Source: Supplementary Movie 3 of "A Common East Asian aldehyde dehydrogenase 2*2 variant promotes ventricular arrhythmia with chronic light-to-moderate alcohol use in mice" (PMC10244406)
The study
The authors compare wild-type and homozygous ALDH2*2 knock-in male C57BL/6 mice, fed a normal liquid diet or a 4% ethanol liquid diet for 7 weeks, and test the electrical behaviour of their hearts.

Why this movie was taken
It is one of four movies, one per mouse group, from tests of susceptibility to pacing-induced ventricular arrhythmia; this one is the wild-type, normal-diet group. An excised, Langendorff-perfused heart is stained with the voltage-sensitive dye Di-4-ANEPPS, which reports membrane potential, and given blebbistatin to reduce motion. It is filmed after programmed electrical stimulation (burst pacing, 20 Hz for 10 s, ten cycles). The methods give a camera rate of 1000 frames per second; the playback rate is not stated and many file frames are repeats. The single panel is a coloured oval on black, presumably the mapped ventricular surface; the colours (blue, purple, red) are presumably the processed optical signal, but no colour key, clock, scale or orientation is given.

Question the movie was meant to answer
How does electrical activity spread over the ventricular surface of this heart after programmed electrical stimulation, and is its pattern regular or disorganised?

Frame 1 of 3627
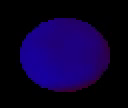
The ventricles here work as an electrically coupled sheet of cardiomyocytes. In a normal beat, each cell fires when sodium channels open, and current through connexin gap junctions brings its neighbours to threshold, while potassium currents repolarise the cells behind. In mouse hearts generally, a wave crosses the ventricular surface in roughly ten milliseconds, and refractoriness stops it turning back. Langendorff perfusion keeps this excised muscle alive, blebbistatin blocks myosin so that cells can fire with little contraction, and Di-4-ANEPPS in their membranes reports voltage. Burst pacing challenges the tissue: if some regions recover late or conduct slowly, a wave can break and re-enter. This wild-type heart on normal diet has functional ALDH2 and no ethanol exposure, so it gives the baseline response.

At this moment most of the mapped myocardium shares a similar membrane state, with a smooth, shallow gradient across it and no sharp front, isolated focus or patchwork. Only a crescent along one margin differs clearly. The broad region is probably near rest, with the crescent either beginning to activate or finishing repolarisation, though without a key the polarity could be reversed, and uneven signal at the curved edge could also contribute. One frame cannot reveal direction or rhythm; whether the crescent spreads inward will help decide.

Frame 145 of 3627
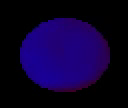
The ventricular myocardium fires and recovers once, as a single coordinated action potential that crosses the sheet. Cells along one shoulder of the mapped surface and into its centre shift first while the opposite flank is barely off baseline. The flank then reaches its own peak as the shoulder side is already falling, as expected when sodium current and gap-junction coupling recruit cells in sequence. The signal rises much faster than it falls, so the changed state is probably depolarisation.

Recovery is not a single smooth fall. The sharp peak fades in the order it spread, shoulder side before flank, the sheet dips, and the signal partly rebounds in the shoulder, centre and flank. The shoulder edge then stays raised longest, while tissue between the centre and the crescent margin returns early. Regional potassium currents could set that order, but a dip and rebound could also come from residual contraction, to which the recovery phase of an optical signal is far more sensitive than its upstroke [PMC10952556]. By now the surface is back near rest, with no broken front or re-entry visible.

The crescent was there before the beat and is there after it, and no wave grows inward from it, so I now read it as mostly an edge effect, not the wave's source. One beat cannot establish rhythm.

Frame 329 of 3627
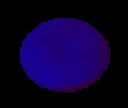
The ventricular myocardium stays electrically quiet through this interval, as expected in diastole. The voltage signal keeps the same shallow gradient across the sheet, with only flicker-sized changes and no new front or focus. Inward-rectifier potassium current is probably holding the cells near their resting potential while sodium channels, inactivated during the beat, become available again.

This pause is informative. In sustained re-entry or fibrillation, some part of the tissue is usually active at any moment, so a shared rest across the mapped surface argues against a circulating wave here. Nor is there a visible extra beat of the kind that calcium leak from the sarcoplasmic reticulum, exchanged for sodium at the membrane, can trigger after fast pacing; small local afterdepolarisations could go undetected.

The marginal crescent stays fixed while the rest of the tissue is quiet, which supports the edge-effect reading. Rhythm remains open until another beat arrives, and repeated frames prevent timing the pause.

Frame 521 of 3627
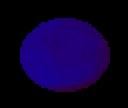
The ventricular myocardium fires a second coordinated beat and returns to rest. As in the first beat, the shoulder side and centre depolarise first while the opposite flank lags. The flank is last to peak, by which time the shoulder side is already falling. The same entry in two beats points to one recurring route of excitation, with fast sodium-driven recruitment through gap junctions and slower potassium-driven repolarisation behind it.

Recovery repeats the first beat's shape: a dip over the whole sheet, a partial rebound in the flank, centre and shoulder, and then a slow fade. Tissue between the centre and the crescent margin is again among the first to recover, and the shoulder edge and a band into the centre are last. That repeatability points to a stable cause, perhaps regional differences in transient outward and other potassium currents, or a small contraction that moves the muscle the same way each beat. Real gradients can favour re-entry when steep, but here the late region simply recovers, leaving no visible returning wave or extra beat.

Two similar beats separated by shared rest favour organised activity over fibrillation; with only one interval, regular timing is still untested.

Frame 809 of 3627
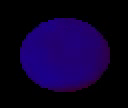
The ventricular myocardium fires a third coordinated beat after another shared rest, then recovers fully. The shoulder side and centre begin to depolarise while the opposite flank is still at baseline. Next the whole sheet is engaged, strongest near the shoulder, and then the flank peaks while the shoulder side falls. The wave therefore enters from the same side for a third time.

After this first peak the sheet dips and partly rebounds, most clearly in the shoulder, the centre and the lower flank, while tissue toward the crescent margin goes on falling. The shoulder edge fades last and a faint residue then drains to rest, probably as slower potassium currents complete repolarisation. The repeated pattern strengthens the case for a fixed regional difference, whether in ion currents, optical signal or the way a slight contraction moves the wall.

The first two intervals are similar, at about 315 and 301 file frames. That is compatible with steady spacing, as expected from one recurring driver, perhaps the sinus node, although repeated frames limit precision. No re-entry or extra beat follows.

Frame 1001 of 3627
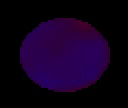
The ventricular myocardium fires a fourth coordinated beat after a long shared rest, and the current frame catches it partway through repolarisation. The sheet holds its diastolic state, then the shoulder side and centre depolarise while the flank is barely changed. Nearly all of the tissue is soon depolarised, and the flank keeps its peak after the shoulder side has begun to fall. This is again a wave entering from the shoulder side.

Recovery has two parts. The first peak fades in the order of activation, leaving the sheet close to even, and a weaker second rise then appears in the shoulder, centre and flank. From there tissue between the centre and the crescent margin and the lower outer flank move back toward rest, while the shoulder edge and a central patch stay raised. The late shoulder signal is thus mostly a second rise, not an unbroken depolarisation. A longer local action potential is one possible cause; residual contraction, which mainly distorts recovery, is another.

A shared pause, the same entry and the same recovery sequence continue to fit organised rhythm. No broken or returning wave is visible, although this beat's recovery is not yet complete.

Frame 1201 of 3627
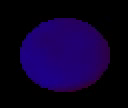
The ventricular myocardium completes its fourth repolarisation and settles into another shared diastole. The remaining depolarised signal in the shoulder and centre fades quickly at first. A trace lingers in the shoulder, then the sheet holds its shallow resting gradient to the end of the interval. The last cells to recover therefore do not re-excite their neighbours, which were already back near rest and probably regaining excitability. This is the step at which uneven recovery could have seeded re-entry, and here the gradient simply dissolves as potassium currents bring the late region down.

No further beat, focus or returning front appears during the pause. The marginal crescent looks slightly broader late in the rest than just after the beat, but the change is slight and gradual, with no invading front. Residual motion or baseline drift could explain it, and might also exaggerate the early recovery beside the crescent.

Four beats, each ending in full, shared rest, favour an organised rhythm, though exact regularity remains unmeasured.

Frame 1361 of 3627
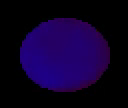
The ventricular myocardium fires a fifth coordinated beat and recovers fully, entering once more from the shoulder side. From shared rest, the shoulder and the tissue reaching into the centre depolarise most at first, with the flank opposite trailing. Almost the whole sheet is then depolarised, and afterwards the flank alone stays strong while the shoulder side has dropped. A strong flank beside a weaker shoulder is therefore the late end of the wave's passage, when the first-activated tissue is already repolarising.

The sheet then evens out, and the shoulder margin climbs a second time while tissue toward the crescent falls. This second rise is not a new activation, because no front spreads from it. It could be a regional late phase of the action potential, but residual contraction is at least as likely, since mouse ventricular cells usually repolarise without a second peak.

Recovery keeps its order, with tissue toward the crescent returning early and the shoulder edge and centre last. All then settle into diastole with no re-entering front, so the rhythm still looks organised and the route of spread is the same as before.

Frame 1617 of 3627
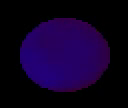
The ventricular myocardium fires a sixth coordinated beat after another shared diastole, and its entry is clear. The shoulder and the tissue along that side depolarise first, grading into the centre, while the opposite flank is still close to rest; the flank then joins, and it is the last to leave its peak. The same entry in every beat so far fits one recurring route of excitation, perhaps where Purkinje fibres deliver the impulse to this wall. In mouse left ventricle the first surface breakthrough is usually near the apex and sometimes higher on the free wall [PMC7957598], but this view has no landmarks to tell which this is. The front looks diffuse, probably because the dye signal averages cells at several depths and the map is smoothed.

Once the first peak has faded, the sheet dips and rebounds. Tissue toward the crescent margin then falls toward baseline while the shoulder edge climbs a second time. The shoulder thus activates early, drops early, and then carries a late second signal, which does not by itself show a longer action potential there. By now only a faint residue remains, mainly between centre and flank, with no returning wave.

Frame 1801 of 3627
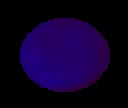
The ventricular myocardium finishes its sixth repolarisation and returns to shared diastole. Most of the remaining depolarised signal fades early, across the upper part of the sheet and along its outer margin. After that the tissue holds a nearly constant, shallow gradient, with only flicker-sized changes. Repolarising potassium currents have probably brought the last cells down, leaving inward-rectifier current to hold them at rest.

A faint trace between centre and flank stays in place through the pause without growing or moving. I had treated all of that residue as unfinished recovery, but the part that persists is more likely a fixed offset in baseline signal, since mouse ventricular action potentials end well before a long diastole does.

No focus, extra beat or returning front appears, so late-recovering tissue again fails to re-excite its neighbours. The sixth cycle therefore ends like the earlier ones, in common rest, which supports organised beating over sustained re-entry. The exact intervals remain unmeasured.

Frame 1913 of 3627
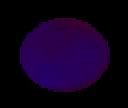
The ventricular myocardium fires a seventh coordinated beat from shared rest, and this one shows its spread most fully. The shoulder side and centre depolarise over two successive views while the opposite flank lags far behind. Nearly the whole sheet then peaks together, and next the flank is the strongest region because the shoulder side has already begun to repolarise. The wave therefore crosses from the shoulder side to the flank, as in the earlier beats.

The signal then dips over the sheet and partly rebounds. The shoulder climbs to a second level, lower than its first peak except near its very edge, while tissue between the centre and the crescent margin falls. Mouse ventricular action potentials generally lack a long plateau or second peak, so this rise may reflect residual contraction or deeper layers adding signal; a regional difference in potassium currents remains possible.

By now the flank and the crescent side have mostly repolarised and the shoulder edge lags, with no returning wave, so the seventh beat repeats an orderly route.

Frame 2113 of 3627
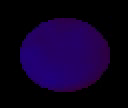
The ventricular myocardium completes its seventh repolarisation and rests again. The shoulder's lagging signal drops almost to baseline early in the interval, leaving only a weak remnant along its outer edge, and the sheet then holds its shallow gradient with flicker-sized changes. No focus, extra beat or returning front appears, so whatever kept the shoulder signal high did not re-excite its recovered neighbours.

The tissue beside the crescent margin also settles early and then holds nearly level. Any rise there late in the pause is barely above flicker and small beside the beat itself, far too slight and slow for a conducted wave. It is better read as steady diastole, perhaps with a trace of muscle relaxing or baseline recovery. At rest, inward-rectifier potassium current is probably holding the cells while sodium channels stay available. The shared rest still fits organised beating.

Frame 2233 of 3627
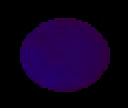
The ventricular myocardium fires an eighth coordinated beat, and its spread repeats the established route. The shoulder side and centre depolarise first while the opposite flank stays close to diastole; the flank then becomes the strongest region as the shoulder side starts to fall. Gap-junction coupling is therefore recruiting the whole surface, probably from the same recurring entry site.

The whole sheet then dips and partly rebounds. The shoulder and a band reaching into the centre rise again, mostly to less than their first peak, while tissue toward the crescent margin is already falling. Because the second rise extends well inside the tissue, an edge effect alone cannot explain it. Yet opposite changes on two sides are also what residual contraction could produce by shifting muscle under the detector, so regional potassium currents remain only one possible cause.

The shoulder edge again lags, then fades. By now a faint, diffuse residue remains above the earlier resting level, so recovery is nearly complete, with no returning wave. Repeated entry and recovery order strengthen the case for organised beating.

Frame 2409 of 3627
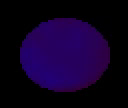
The ventricular myocardium completes its eighth repolarisation and returns to shared diastole. The diffuse residue over the shoulder and centre drops early in the interval, then the sheet stays near its shallow resting gradient with only flicker-sized changes. Potassium currents have probably brought the last depolarised cells down, and inward-rectifier current now holds them at rest while sodium channels stay available for the next impulse.

The tissue at the crescent margin wavers slightly during the pause, but the change is within flicker and does not build. There is no sign of cells there depolarising toward threshold.

No focus, extra beat or returning front appears. An eighth beat that ends in common rest shows the tissue waiting for its next impulse, not sustaining its own circuit, though a re-entrant path outside the mapped surface cannot be excluded by this view alone.

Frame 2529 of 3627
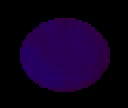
The ventricular myocardium fires a ninth coordinated beat from shared rest and enters by its usual route. The shoulder side and centre are strongly depolarised while the outer flank has only begun to change. Then almost the whole sheet peaks, and the flank holds longest as the shoulder side drops back.

The first peak is lost quickly, in the order it spread, and a slower, fainter tail follows. Mouse ventricular cells generally have such a shape, with transient outward potassium current driving the early drop and slower potassium currents the tail; in mouse ventricle, half-repolarisation takes only several milliseconds and late repolarisation tens [PMC10250535]. The same is probably happening here. Within the tail, though, the signal rebounds slightly in the flank while the shoulder stays raised and fades last. That part is not explained by a simple triangular action potential, and residual contraction could contribute.

A slight diffuse residue remains, including beside the crescent, with no returning wave or extra beat, in keeping with organised rhythm.

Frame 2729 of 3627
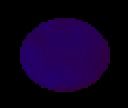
The ventricular myocardium completes its ninth repolarisation and returns to shared diastole. The diffuse residue left by the beat drains mainly early in the interval, over the upper sheet and from the centre toward the lower margin. After that the voltage signal holds its shallow resting gradient. This gradual, near-simultaneous fade, with no moving boundary, is what cells repolarising in place should look like, probably as slow potassium currents give way to inward-rectifier current, though baseline recovery in the processed signal could contribute to the tail.

A faint central trace persists without growing or travelling, which again suits a fixed offset better than unfinished repolarisation. Any late broadening of the crescent is barely above flicker, so this pause adds little to the case for muscle relaxation.

No focus, extra beat or returning front appears. The tissue has probably regained excitability yet stays silent, so the ninth cycle also fits a heart waiting for its next conducted impulse rather than sustaining re-entry.

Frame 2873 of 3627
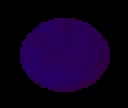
The ventricular myocardium fires a tenth coordinated beat, here sampled from entry to rest. The shoulder side and centre depolarise first while the opposite flank is still close to diastole. The whole sheet then peaks, and the flank stays strong as the shoulder side and the tissue toward the crescent fall, so the wave enters by its usual route. A brief dip and a partial rebound of the flank, centre and shoulder follow, as before.

During later recovery, the shoulder edge stays raised beside tissue already moving toward rest. Gap-junction current normally blunts voltage differences between neighbouring cells, so this contrast may be partly residual contraction, though regional potassium currents could also contribute. If it is a true voltage gradient, it is where re-entry could start, but the shoulder fades in place and the whole sheet returns to rest without a second front.

All ten beats are spaced by roughly 290 to 315 file frames. That is a nearly regular rhythm, as one steady driver would produce, provided the repeated frames are evenly distributed.

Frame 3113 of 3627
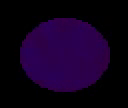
The ventricular myocardium fires an eleventh coordinated beat, and it arrives about when the earlier spacing of roughly 300 file frames predicts. The sheet holds its shallow resting gradient until the depolarisation, with no extra beat or focus. This strengthens the case for a regular rhythm, still assuming the repeated frames are evenly distributed. Regularity does not identify the driver: the sinus node is likely, but a steady ventricular focus or continuing stimulation could also produce it.

The beat again enters from the shoulder side. A faint early change there is followed by strong depolarisation of the shoulder and centre with the outer flank behind. The flank then becomes the strongest region as the shoulder side falls. After the usual dip and rebound, the flank, centre and shoulder remain raised while tissue toward the crescent margin is closest to rest, with motion still a possible contributor to the contrast.

By now potassium currents have probably completed most of the recovery. The faint residue is spread diffusely across the sheet, with no isolated active patch or returning front, so organised beating continues.

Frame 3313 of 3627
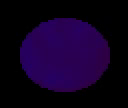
The ventricular myocardium completes its eleventh repolarisation and waits in shared diastole. The remaining signal drains mostly early in the interval, over the upper sheet and the margin away from the crescent. It fades in place, without a moving boundary, as expected if potassium currents are bringing the last cells to rest, although baseline recovery after the beat could contribute. Thereafter the sheet holds its shallow gradient with little more than flicker, probably stabilised by inward-rectifier current.

The crescent looks slightly broader late in the pause and again launches no wave, so slow relaxation or baseline drift remains the likelier cause.

No extra beat, focus or returning front appears. At the earlier spacing of roughly 300 file frames, the twelfth beat is not yet due, so this silence is compatible with a regular rhythm but does not test it further. The tissue has probably regained excitability and still waits for its next impulse, which continues to argue against sustained re-entry on this surface.

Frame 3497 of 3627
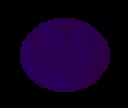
The ventricular myocardium fires a twelfth coordinated beat and returns to shared rest. It comes about 314 file frames after the last, close to the established spacing, so it supports a nearly regular rhythm, still assuming evenly spread repeats. From quiet diastole the shoulder side and centre begin to depolarise while the outer flank is little changed. Nearly the whole sheet follows, and the flank reaches its peak as the shoulder side is already falling, which is the same route as before.

Recovery starts with a dip over the whole sheet and a partial rebound in the flank, centre and shoulder. It then shows a clear slant: tissue from the crescent side into the lower centre falls first, while the shoulder and flank remain raised on the other side of a diagonal boundary. Regional potassium currents could set this order, but the shoulder edge rises a second time as its neighbours fall, so residual contraction may exaggerate the contrast. The late side then fades without re-exciting the recovered side, leaving the shallow resting gradient.

Twelve similar beats, each followed by common rest, point to organised, regular activation rather than sustained re-entry on this surface.

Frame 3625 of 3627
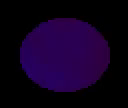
The ventricular myocardium rests through the end of the recording. After the twelfth beat the voltage signal keeps a shallow gradient, with changes barely above flicker, so the cells are probably held near resting potential by inward-rectifier current. No front or focus develops. The resting signal is also nearer the depolarised side, and more even across the sheet, than it was at the start. The beats kept about the same size while this happened, so a drifting optical baseline is likelier than cells slowly losing resting potential. At roughly 300 file frames per beat, the thirteenth would fall just after the last frame, so this silence neither tests the rhythm further nor suggests a missed beat.

Across the movie, this wild-type, normal-diet heart shows twelve whole-surface activations, each entering from the shoulder side and reaching the opposite flank last, with shared rest between beats and no visible re-entry. That is organised, nearly regular activity after burst pacing. The driver, the absolute rate and the cause of the late shoulder signal remain unsettled, and one heart cannot establish the group's susceptibility.

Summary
The ventricular cardiomyocytes behave as one coupled sheet: sodium current fires each cell, gap junctions recruit its neighbours, and potassium currents restore rest. Di-4-ANEPPS reports twelve such beats, starting near file frames 22, 337, 638, 946, 1240, 1534, 1835, 2150, 2444, 2752, 3039 and 3354 (each within about seven frames). Intervals average about 303 file frames and range from about 288 to 315.

In all twelve beats the shoulder side and centre depolarise first and the opposite flank last. The first peak then fades in the same order, so the flank is briefly the strongest region while the shoulder side is already falling (for example, frames 960, 1254 and 1856). The whole sheet dips and partly rebounds, after which tissue toward the crescent recovers early and the shoulder edge last. The whole sheet then rests, and the recovered tissue is not re-excited.

The diastolic signal was not constant across the movie. It moved slowly toward the depolarised side and became more even over the surface (compare frames 1, 2729 and 3625), while the size of each beat stayed about the same.

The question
The movie answers the pattern question clearly for this heart's mapped surface: activity is organised and nearly regular. There are twelve beats with quiet between them and no extra beat, and their spacing varies by only a few per cent, assuming repeated frames are evenly distributed. Shared diastole (for example, frames 1, 2729 and 3625) argues against sustained re-entry or fibrillation. The study's two ventricular-arrhythmia movies, from ethanol-fed hearts, show no such quiet periods, whereas its normal-diet ALDH2*2 heart also beats with long rests.

The direction of spread is also answered: from the shoulder side to the opposite flank in every beat, within a few file frames. Without a scale, true clock or orientation, conduction speed, rate and anatomical origin remain unknown. The driver is also unidentified, and one heart cannot establish the group's susceptibility.

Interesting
1. The shoulder activates early and falls early, then carries a late second signal and recovers last. Weaker potassium currents could prolong local action potentials, or residual contraction may distort the signal. The whole-sheet dip and rebound make contraction a serious candidate, because motion disturbs the recovery phase far more than the upstroke [PMC10952556]. The pattern is repeatable; the cause is uncertain. Ratiometric mapping with more complete motion block, then regional patch clamp, could separate these.

2. The resting signal drifts toward depolarisation across all twelve beats. I am confident of the drift, but dye bleaching, washout or signal processing is likelier than true depolarisation from, say, poor perfusion and extracellular potassium build-up. The peaks shifted along with the baseline and beat size was kept, which fits an optical offset better. Ratiometric recording, unpaced dye controls and microelectrodes would test this; a true depolarisation should also reduce sodium-channel availability and slow conduction.

3. Entry is on the shoulder side in every beat. A Purkinje exit site fed by sinus rhythm is plausible, but a steady ventricular focus or continuing stimulation would look similar. Confidence is high for the side of entry and low for the driver. A simultaneous ECG, atrial mapping and a stimulus log would distinguish them.

